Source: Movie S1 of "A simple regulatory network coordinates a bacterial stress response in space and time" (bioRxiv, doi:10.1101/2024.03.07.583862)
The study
The authors image E. coli (AB1157 background, flhD deleted so that cells stay in the channels) in 'mother machine' microfluidic trenches. They follow 31 plasmid-based transcriptional reporters for genes linked to OxyR, a transcription factor oxidised by hydrogen peroxide, before and during continuous treatment.

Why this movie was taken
It shows two reporters one above the other, PtrxC (top) and PhemH (bottom). Grey level is reporter fluorescence, brighter meaning more reporter protein. The caption calls it CFP; the methods imply GFPmut2 for these two promoters. Each column is a one-cell-wide trench. Medium enters at the open end; the mother cell sits at the closed end and the frontier cell nearest the opening. Ends are not labelled, but the aligned lower ends suggest the closed end is at the bottom. Medium with 100 µM hydrogen peroxide flows from 0 min onward. One frame every 3 min, printed clock -105 to 390 min, 37°C. Scale bar 10 µm.

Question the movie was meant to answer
How do reporter brightness and cell growth change over time after treatment starts, do the two reporters differ, and does position in the trench matter?

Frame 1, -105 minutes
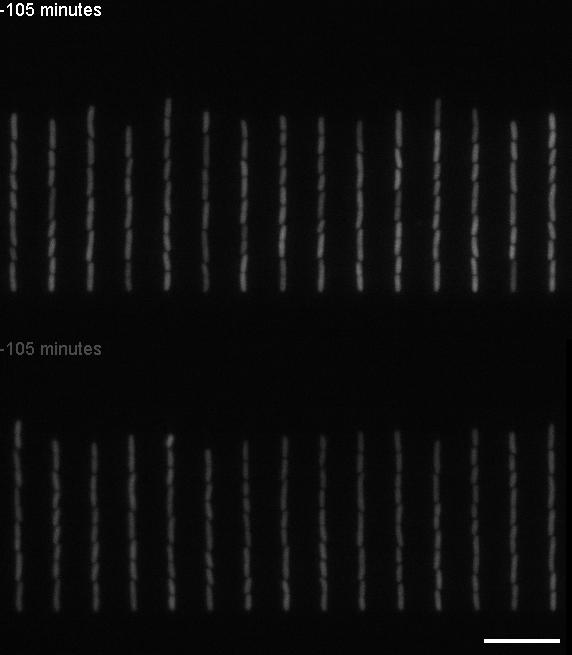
These E. coli grow and divide in single file. The mother cell stays at the closed end, probably the lower, aligned one, while growth pushes her descendants toward the medium and eventually out. Hydrogen peroxide crosses membranes readily, and cells normally keep it very low with the peroxidase Ahp and catalases. When it rises, it oxidises OxyR, which then activates defence genes. From other work, hemH encodes ferrochelatase, which inserts iron into haem, the cofactor catalase needs. trxC encodes thioredoxin 2, a disulphide reductase strongly induced by peroxide, although deleting it caused no obvious defect under peroxide stress [PMC10751367]. Each promoter here drives a stable fluorescent protein, so brightness reflects synthesis balanced against dilution by growth. The experiment will test how both promoters and growth respond to sustained peroxide, and whether cells nearer the opening shield those behind by scavenging it, as reported for another OxyR reporter in such trenches [PMC10935545].

At -105 min no peroxide has been added, and the cells show basal expression. Each trench holds an unbroken file of about seven to nine rods, short and long ones mixed, as expected of cells dividing out of step. PtrxC cells are somewhat brighter and differ visibly between neighbours, perhaps through plasmid copy number or promoter noise; PhemH cells are dimmer and more even. In both strains the frontier cells are about 20% dimmer than the mothers, the opposite of what exposure should produce and possibly partly optical.

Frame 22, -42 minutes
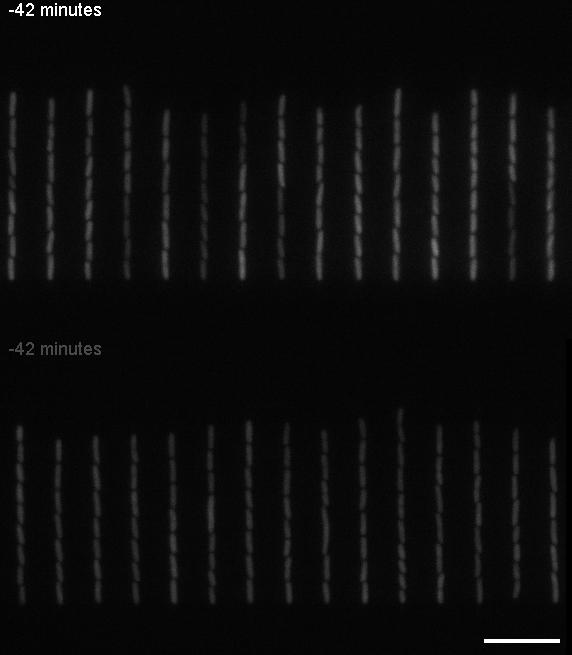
The untreated cells are still growing and dividing steadily, and their movement now supports placing the closed end at the lower, aligned end. In the second PtrxC trench from the right, the dim mother seen at -105 min has given rise to a run of three or four dim cells, pushing her brighter neighbours toward the opening. A dim mother near the middle of the PtrxC row has likewise founded a dim run. Both strains stretch by about 5% every 3 min, a doubling time of roughly 40 min, and cells near the opening grow at least as fast as those behind.

This also bears on the noise. In 63 min, about one and a half doublings replace roughly two-thirds of a stable reporter, so a lineage that stays dim must keep making less of it. Inherited low plasmid copy number is a likely cause, and a brief promoter fluctuation is less likely. Bright and dim stretches therefore reflect ancestry, which could be mistaken for a position effect in single trenches. PhemH remains dimmer and more even, and neither promoter shows induction.

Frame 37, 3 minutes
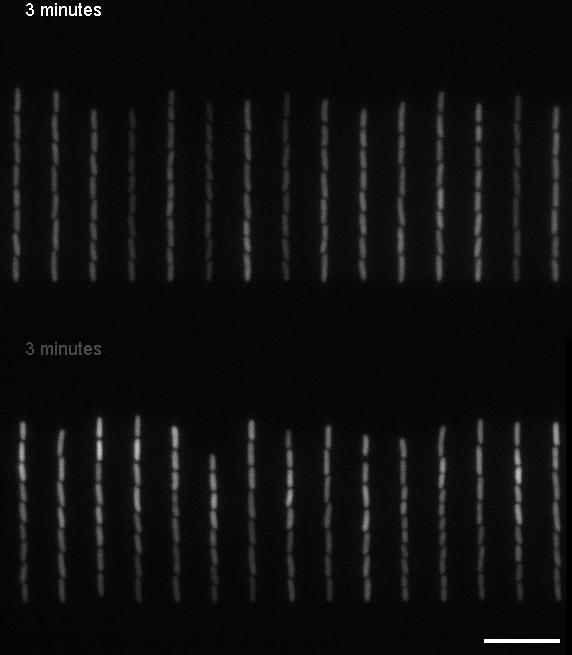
PhemH switched on abruptly around the start of treatment. Outer cells were already about 20% above baseline at -3 min, roughly twofold at 0 min and threefold by 3 min, while mothers rose only about a quarter. Since making and maturing fluorescent protein takes minutes, peroxide must have arrived several minutes before the nominal zero. Peroxide should diffuse along roughly 25 µm in seconds, so the graded response suggests that outer cells are scavenging it before it reaches those behind.

PtrxC has barely moved, at most about 10% up in the outer cells, perhaps because it responds more slowly or needs more oxidised OxyR. Its dim lineages have filled their trenches, supporting inherited low expression. Growth in the outermost 8 µm, two or three cells, has already dropped from about 5.5% to 3% per 3 min in both strains. Peroxide is therefore acting on PtrxC cells too, and late arrival alone is unlikely to explain their delay. Deeper PhemH cells keep their pace, so shielding seems to protect growth as well.

Before treatment, one PhemH cell brightened and elongated, probably from spontaneous stress, then reached the opening and washed out; it did not seed the later response.

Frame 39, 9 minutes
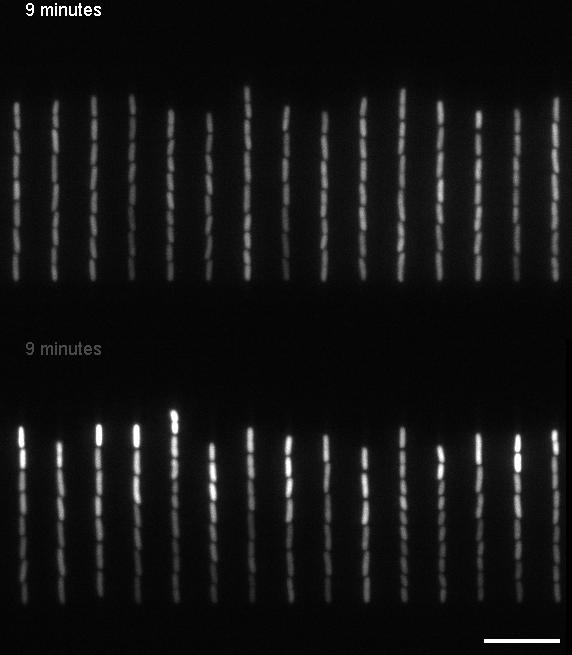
PtrxC has now joined the response, about 6 min behind PhemH. It jumped by 6 min, and by 9 min its outer cells have roughly doubled their reporter and mothers have gained about a quarter. PhemH mothers have barely changed since 3 min, so a general illumination rise is unlikely. PtrxC was therefore slower, not silent. Its deeper reach argues against my suggestion that it needs more oxidised OxyR; it may respond to lower peroxide.

PhemH output is still climbing, but chiefly in the outermost two to four cells, steepening the gradient. This fits outer cells continuing to scavenge peroxide for those behind, although neighbours still vary.

The growth cost now falls hardest on exposed PtrxC cells. Their outermost 8 µm lengthened only about 1% between 6 and 9 min, against 5.5% before treatment, while cells behind slowed only slightly. PhemH outer cells slowed until about 6 min but have already returned to roughly 5% per 3 min. Slower dilution would help reporter accumulate, but cannot explain such fast rises; new synthesis must dominate. Peroxide damage to metabolic enzymes is a likely cause of the slowing. In earlier work the same dose halted the outermost one or two cells while interior cells recovered quickly [PMC10935545].

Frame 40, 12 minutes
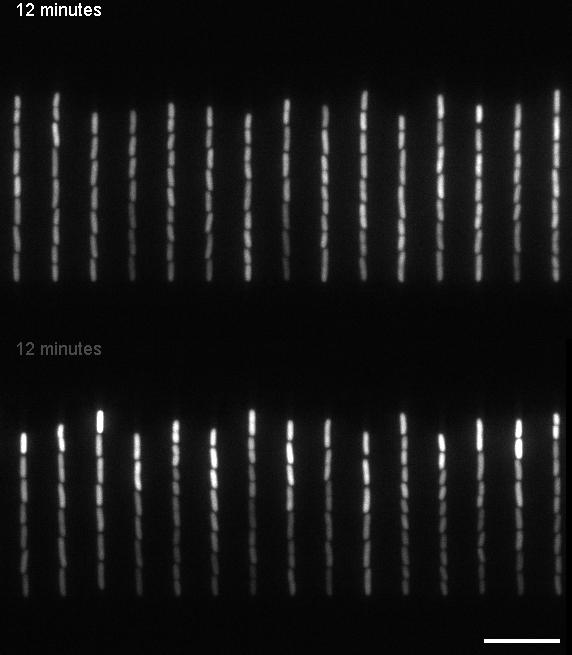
Growth now depends on position in the PtrxC trenches: exposed cells are strongly slowed while shielded ones nearly keep pace. From 6 to 12 min the outermost 8 µm of these files lengthened only about 2% per 3 min, against 5.5% before treatment, and the cells just behind about 4%. Shielding therefore carries a growth benefit. PhemH outer cells have largely recovered, lengthening about as fast as those behind them at 4.5% per 3 min, still constricting and separating.

PtrxC keeps accumulating reporter along most files, including many mothers, whereas PhemH gains are now small and confined to outer cells. The inner PhemH cells remain near baseline, probably because less peroxide reaches them. The pattern is not purely positional: in several PhemH files the second or third cell outshines the frontier cell, so individual cells differ in promoter response or perhaps plasmid copy number.

Growth has also expelled frontier cells from several trenches, including some of the brightest PhemH responders, leaving the cells behind them most exposed.

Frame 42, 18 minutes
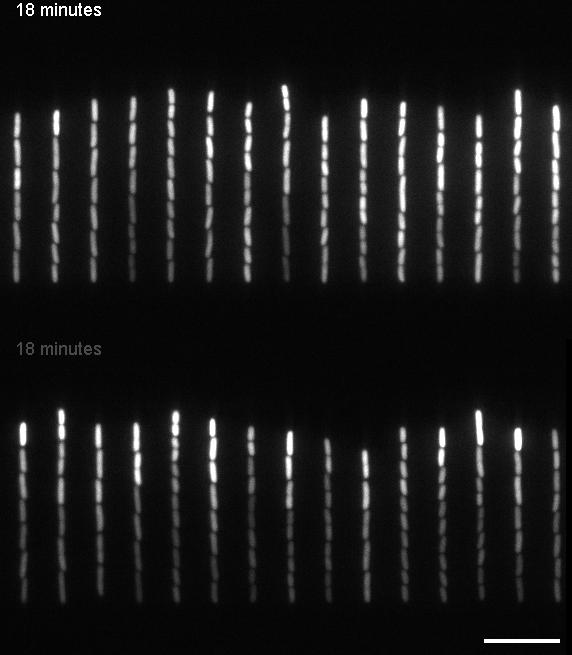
The PtrxC response is still building and has now taken on a clear positional pattern. Outer cells brighten most, while mothers and their immediate neighbours gain little. The second trench from the right is the best test, because one dim lineage had filled it before treatment. Its outermost four or so cells are now among the bright ones while their relatives near the mother remain dim, so shared ancestry cannot explain the split. Scavenging by outer cells probably leaves inner cells with less oxidised OxyR.

PhemH adds little further. Mothers stay near baseline, and where bright frontier cells have been expelled, for example from the seventh and last trenches, the newly exposed cells remain modest. One guess is that PhemH fired mainly in an initial burst and has since fallen back, leaving stable reporter in early responders.

Growth shows the same split. The outermost 8 µm of PtrxC files still lengthened only about 2% per 3 min, a doubling time near 100 min, while the cells behind are back near 5%, their rate before treatment. PhemH cells grow at nearly normal rates throughout. The slowing is thus largely confined to the PtrxC cells that faced peroxide without warning.

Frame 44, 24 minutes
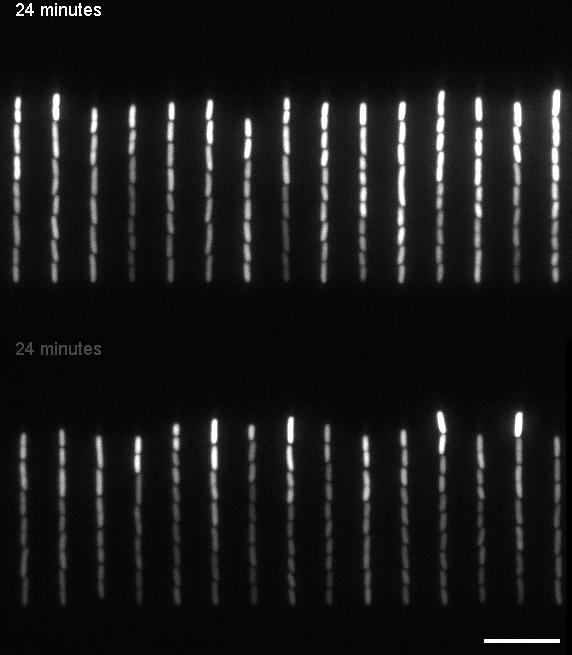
The two promoters are now diverging. PtrxC keeps driving synthesis in the outer cells, whereas PhemH's early response is being carried out of the trenches by growth. In the eighth PtrxC trench, cells that moved up after the frontier pair was expelled have themselves brightened, while mothers change little. Several outer cells are near display saturation, so their true rise may be larger.

In PhemH, bright frontier cells have left trenches 1–3 and 13, and the cells replacing them remain only moderately bright. At treatment onset, exposed cells brightened within about 6 min, so reporter lag alone is an unlikely explanation. This strengthens the initial-burst idea: cells that spent the first minutes shielded probably raised their peroxide defences before reaching the front. A few very bright PhemH cells persist at the opening, probably retaining early reporter, though ongoing synthesis is possible.

Growth is recovering in the outermost PtrxC cells, from about 2% to 4% per 3 min, as stalled frontier cells leave and cells from behind take their place. Whole files in both strains now double in about 40 min, as before treatment.

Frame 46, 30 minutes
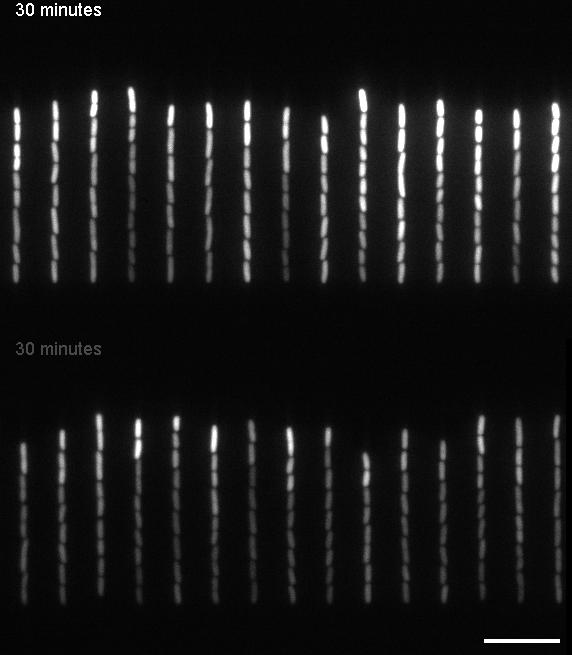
PtrxC cells now appear to be nearing a balance between synthesis and dilution, while PhemH cells continue to lose their early response. PtrxC outer cells stay bright and mothers change little. In trenches 9 and 14, losing frontier cells brought dimmer cells to third place, but these have brightened little. Holding their level while growing roughly 10% still requires continued synthesis, though near saturation further gains in the brightest cells could be missed.

The very bright PhemH frontier cells in trenches 12 and 14 were washed out by 27 min. Their successors remain modest at 30 min, although cells at treatment onset responded within about 6 min. This again favours an early burst of hemH expression that ended, probably as peroxide defences built up. The bright pair in trench 4 persists and probably carries early reporter.

Growth has recovered. Files in both strains lengthen about 10–11% in 6 min, the rate before treatment, and even the outermost PtrxC cells are back near 5% per 3 min. Cells that reached the front gradually evidently tolerate the same medium that stalled the first ones, consistent with raised defences.

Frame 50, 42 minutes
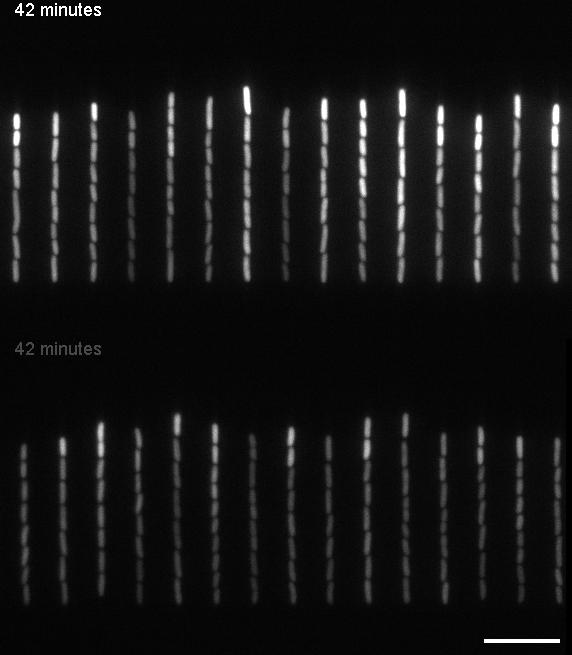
The first generation of strongly induced cells is now leaving the PtrxC files too, so both promoters look like they peaked and are settling to lower, adapted output. Very bright outer PtrxC cells have gone from trenches 2, 4, 5 and 6. Successors in 5 and 6 have stayed moderate for at least 6 min at the front, so my earlier "balance" was premature. Trench 3 differs: its newly exposed cells brightened strongly. Mothers hold low, steady levels.

PhemH lost its last very bright early responders, in trenches 4, 6 and 8, by 39 min. However, the pair that reached the front of trench 3 brightened gradually until 42 min, so hemH induction has probably weakened rather than ended, correcting my stricter burst idea. Raised peroxide scavenging is a likely cause of the weaker responses.

Growth holds at its recovered pace, with files doubling in about 40 min in both strains. The outermost PtrxC cells lengthen slightly less than before treatment, about 4.8% against 5.5% per 3 min, so constant exposure may carry a small lasting cost.

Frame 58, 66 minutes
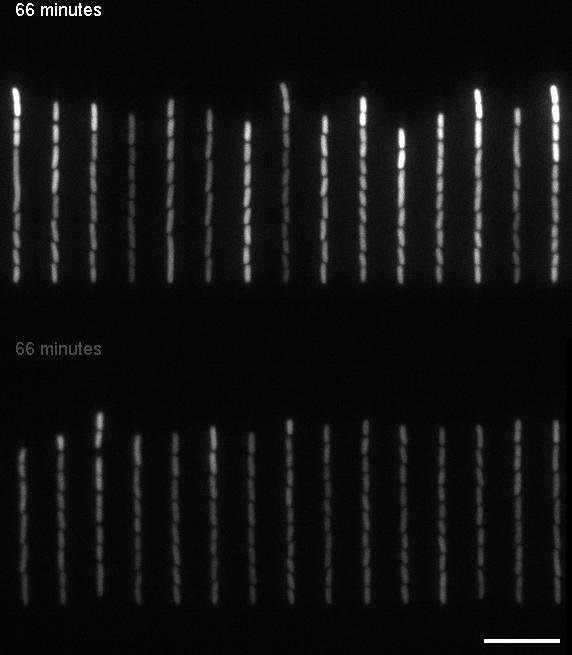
The PtrxC response is sustained, with cells renewing their reporter as they approach peroxide, while PhemH relaxes toward a low level. In the last PtrxC trench, about four outer cells are now bright. Growth has carried most of the bright pair seen at 42 min out, so these are probably descendants of middle cells that were only moderate then. That revises my view that PtrxC had passed its peak: output varies between trenches, and frontier cells in 9 and 12 are only moderate.

PhemH frontier cells still brighten occasionally, as in trench 3, but more weakly than before, and mothers in both strains stay comparatively dim. Adapted cells are probably scavenging enough peroxide to limit OxyR oxidation, with trxC remaining more responsive.

Growth stays close to its rate before treatment, with doubling near 42 min in both strains; only the outermost PtrxC cells lag a little, near 47 min. In the first PtrxC trench a recognisable long cell grew at a similar pace, from about 6 to 8.4 µm in 24 min, without visibly dividing, while the two cells behind it divided. Division is thus delayed there without a matching loss of growth, perhaps by DNA damage, although the cell was already long.

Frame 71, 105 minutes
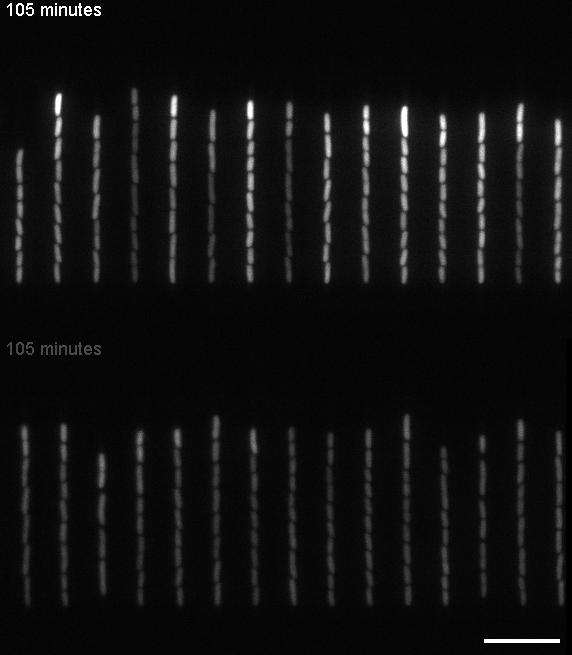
The system has settled into a sustained state in which PtrxC cells still induce as they reach peroxide, while PhemH stays weak. In the fourteenth PtrxC trench, a dim second cell at 93 min brightened at the front by 99 min and appears as a bright, apparently newly divided pair by 105 min; the mother and her neighbours stay dim. Frontier cells in trenches 2 and 5 are now bright too. Adaptation therefore has not stopped exposed cells from inducing trxC. PhemH frontier cells are only slightly above those behind, consistent with weaker induction.

The long undivided PtrxC cell in trench 1 brightened as it approached the opening, shone strongly along its length by 93 min and was washed out by 105 min at about 13–14 µm, up from 8. Blocked division thus prevented neither growth nor gene expression, which would fit an SOS-type division block, though nothing here reports DNA damage. The cells behind it lengthened about 80% in 39 min, a doubling time near 45 min, so growth in that trench is close to its pace before treatment.

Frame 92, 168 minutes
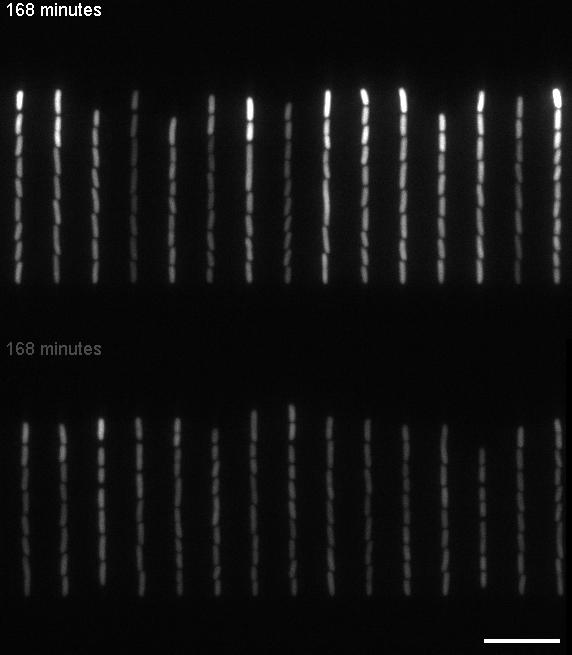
Each new generation of PtrxC cells now repeats the same response, staying moderate in the trench, then inducing on reaching peroxide and washing out as growth brings up replacements. In trench 14, the bright pair was gone by 117 min, a successor was bright at 126–135 min, and a dim cell led from 147 to at least 159 min. That successor's dimness shows that induction timing or strength varies even at the front. Trench 1, only moderate at 105 min, has had bright outer cells since 117 min. Mothers stay comparatively steady, so outer cells probably still shield them.

Trenches 4, 6, 8 and 14 remain dim overall, fitting an inherited low reporter dose, perhaps plasmid copy number, that scales down the peroxide response.

PhemH stays weak in most cells but fires in isolated frontier cells: trench 3 at 117–120 min, trench 15 at 135, trench 4 at 150, trench 2 most strongly at 156, and trench 3 again by 168. So hemH remains inducible in some exposed cells. In trenches 3 and 13 all cells now sit apart from their neighbours, a trait shared along each file, so probably inherited; such gaps might weaken shielding.

Growth and division continue in both strains, but roughly 6 µm cells in PtrxC trenches 7 and 9 suggest that division is delayed in some.

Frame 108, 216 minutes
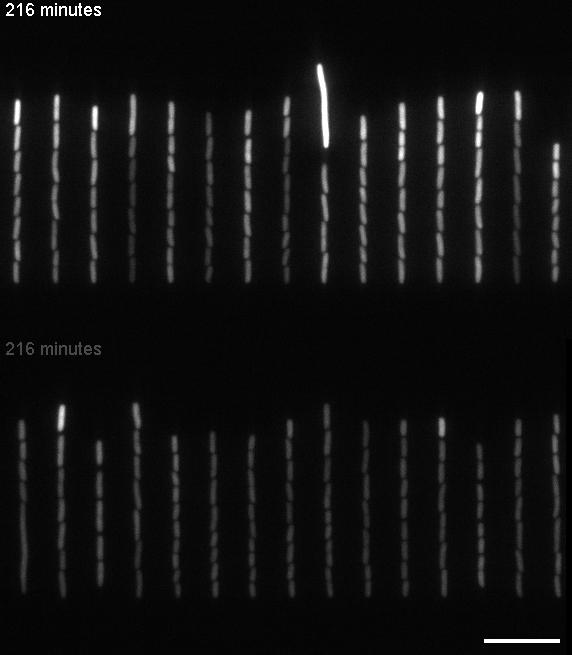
One PtrxC cell shows division failing while growth and stress-gene expression continue, which confirms the delay suspected in trench 9. Without visibly dividing, it grew from about 6.5 to 11 µm in 48 min, a doubling time near 60 min, while the cells behind it doubled in total length in about 45 min and kept dividing. It was already brightening by 192 min with two cells still ahead of it, then became very bright and is now leaving the trench. Position alone therefore did not set its response. Unusually high internal damage, perhaps with an SOS division block, is a plausible cause; slower dilution would contribute only modestly.

Elsewhere the exposure cycle continues. Even in the dim PtrxC trenches 4, 8 and 14, outer cells now outshine their relatives near the mother, so a low basal level does not abolish induction. PhemH stays weak overall, but frontier cells in trenches 2 and 12 brightened after 207 min, so hemH remains sporadically inducible at the front.

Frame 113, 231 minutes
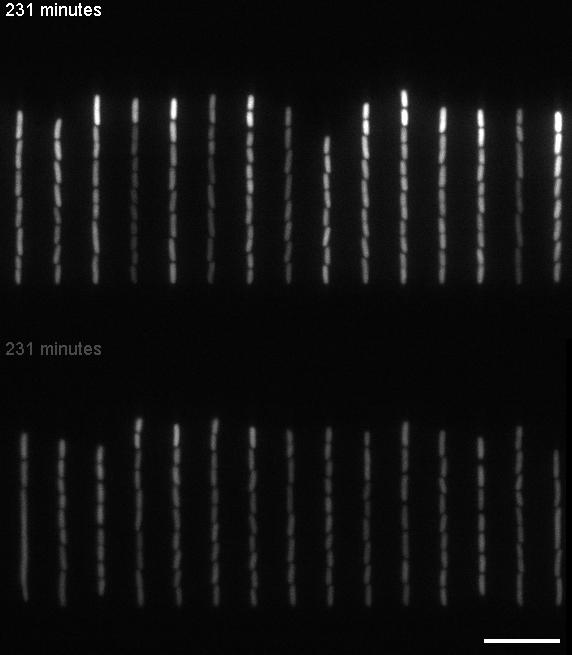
Division failure and stress-gene expression can be uncoupled in these cells. In PhemH trench 1, the mother has become an undivided filament, growing from roughly 12 to 15 µm in 15 min (doubling near 45 min) while staying dim. A filament at the shielded end argues against direct frontier exposure as the sole trigger; inherited or internal damage could block division, though the cause is not reported here.

The very bright PtrxC filament in trench 9 stayed until 228 min and was gone by 231, so my "now leaving" was premature. It lengthened little, while smaller cells behind it grew and closed the gap. They stayed moderate, suggesting its extreme response was specific to that cell.

PtrxC induction at the front continues. In the last trench, the retained outer cells brightened strongly while the file lengthened about 24% (doubling near 48 min), so synthesis outpaced dilution. PhemH lost its bright frontier cells in trenches 2 and 12 by 219 min; their successors remain weak, with only modest rises in trenches 4, 5 and 7.

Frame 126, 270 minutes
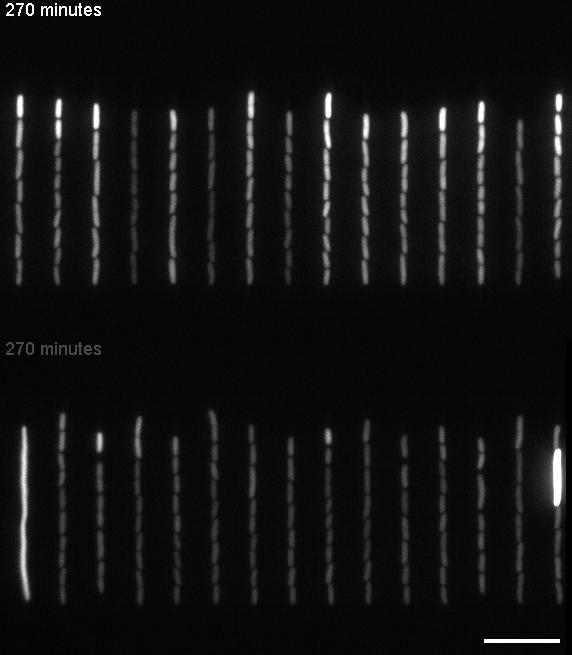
Division failure and hemH induction, which I called uncoupled, are now linked by a delay. The PhemH trench 1 filament began to brighten slowly after about 234 min and was some 60% brighter by 252 min, although cells still stood between it and the medium and its neighbours' mothers stayed flat. By 255 min those cells had gone, it occupied the whole trench, and it then brightened steeply along its length, nearly doubling by 270 min and reaching roughly 23 µm without visibly dividing. Exposure of its outer end probably accelerated a rise that internal stress had already started, with reporter spreading through a continuous cytoplasm. Its growth has slowed, doubling in about 60 min against 45 before.

A second PhemH cell, in the last trench, lit up between 231 and 243 min and is now saturated. It still has a dim cell ahead and dim cells behind, so local peroxide alone cannot explain it. It elongated without visibly dividing; a failing internal defence or plasmid amplification are guesses.

PtrxC keeps its exposure cycle. In trench 9, cells uncovered when the filament left brightened by 249 min, while dim trench 14 had a brighter frontier cell at 243 min that washed out by 258. Most PhemH cells remain weak, apart from frontier cells in trenches 3 and 9.

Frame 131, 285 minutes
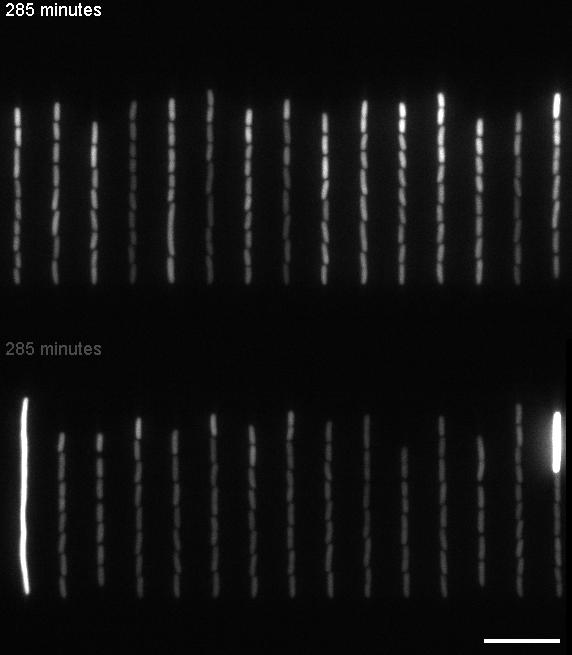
The two extreme PhemH responders are now growing more slowly than their neighbours, so strong hemH induction goes with failing growth here. The trench 1 filament brightened further but lengthened only from about 23 to 26 µm in 15 min without visibly dividing. That is a doubling time near 85 min, against about 45 min while it was still dim. In the last trench, the saturated cell gained only about 8%, while the dim cells behind it gained about 28% (doubling near 43 min) and pushed it to the opening after the cell ahead was lost. Accumulating internal damage probably both impairs growth and raises hemH expression. Slower dilution adds reporter, but the filament's earlier steep rise needed new synthesis.

PhemH otherwise stays weak: bright frontier cells in trenches 3 and 9 washed out by 273 min, leaving dim successors. PtrxC's exposure cycle continues. Trench 12 lost its bright frontier cell by 279 min, and the cells uncovered brightened within 6 min, while mothers changed little.

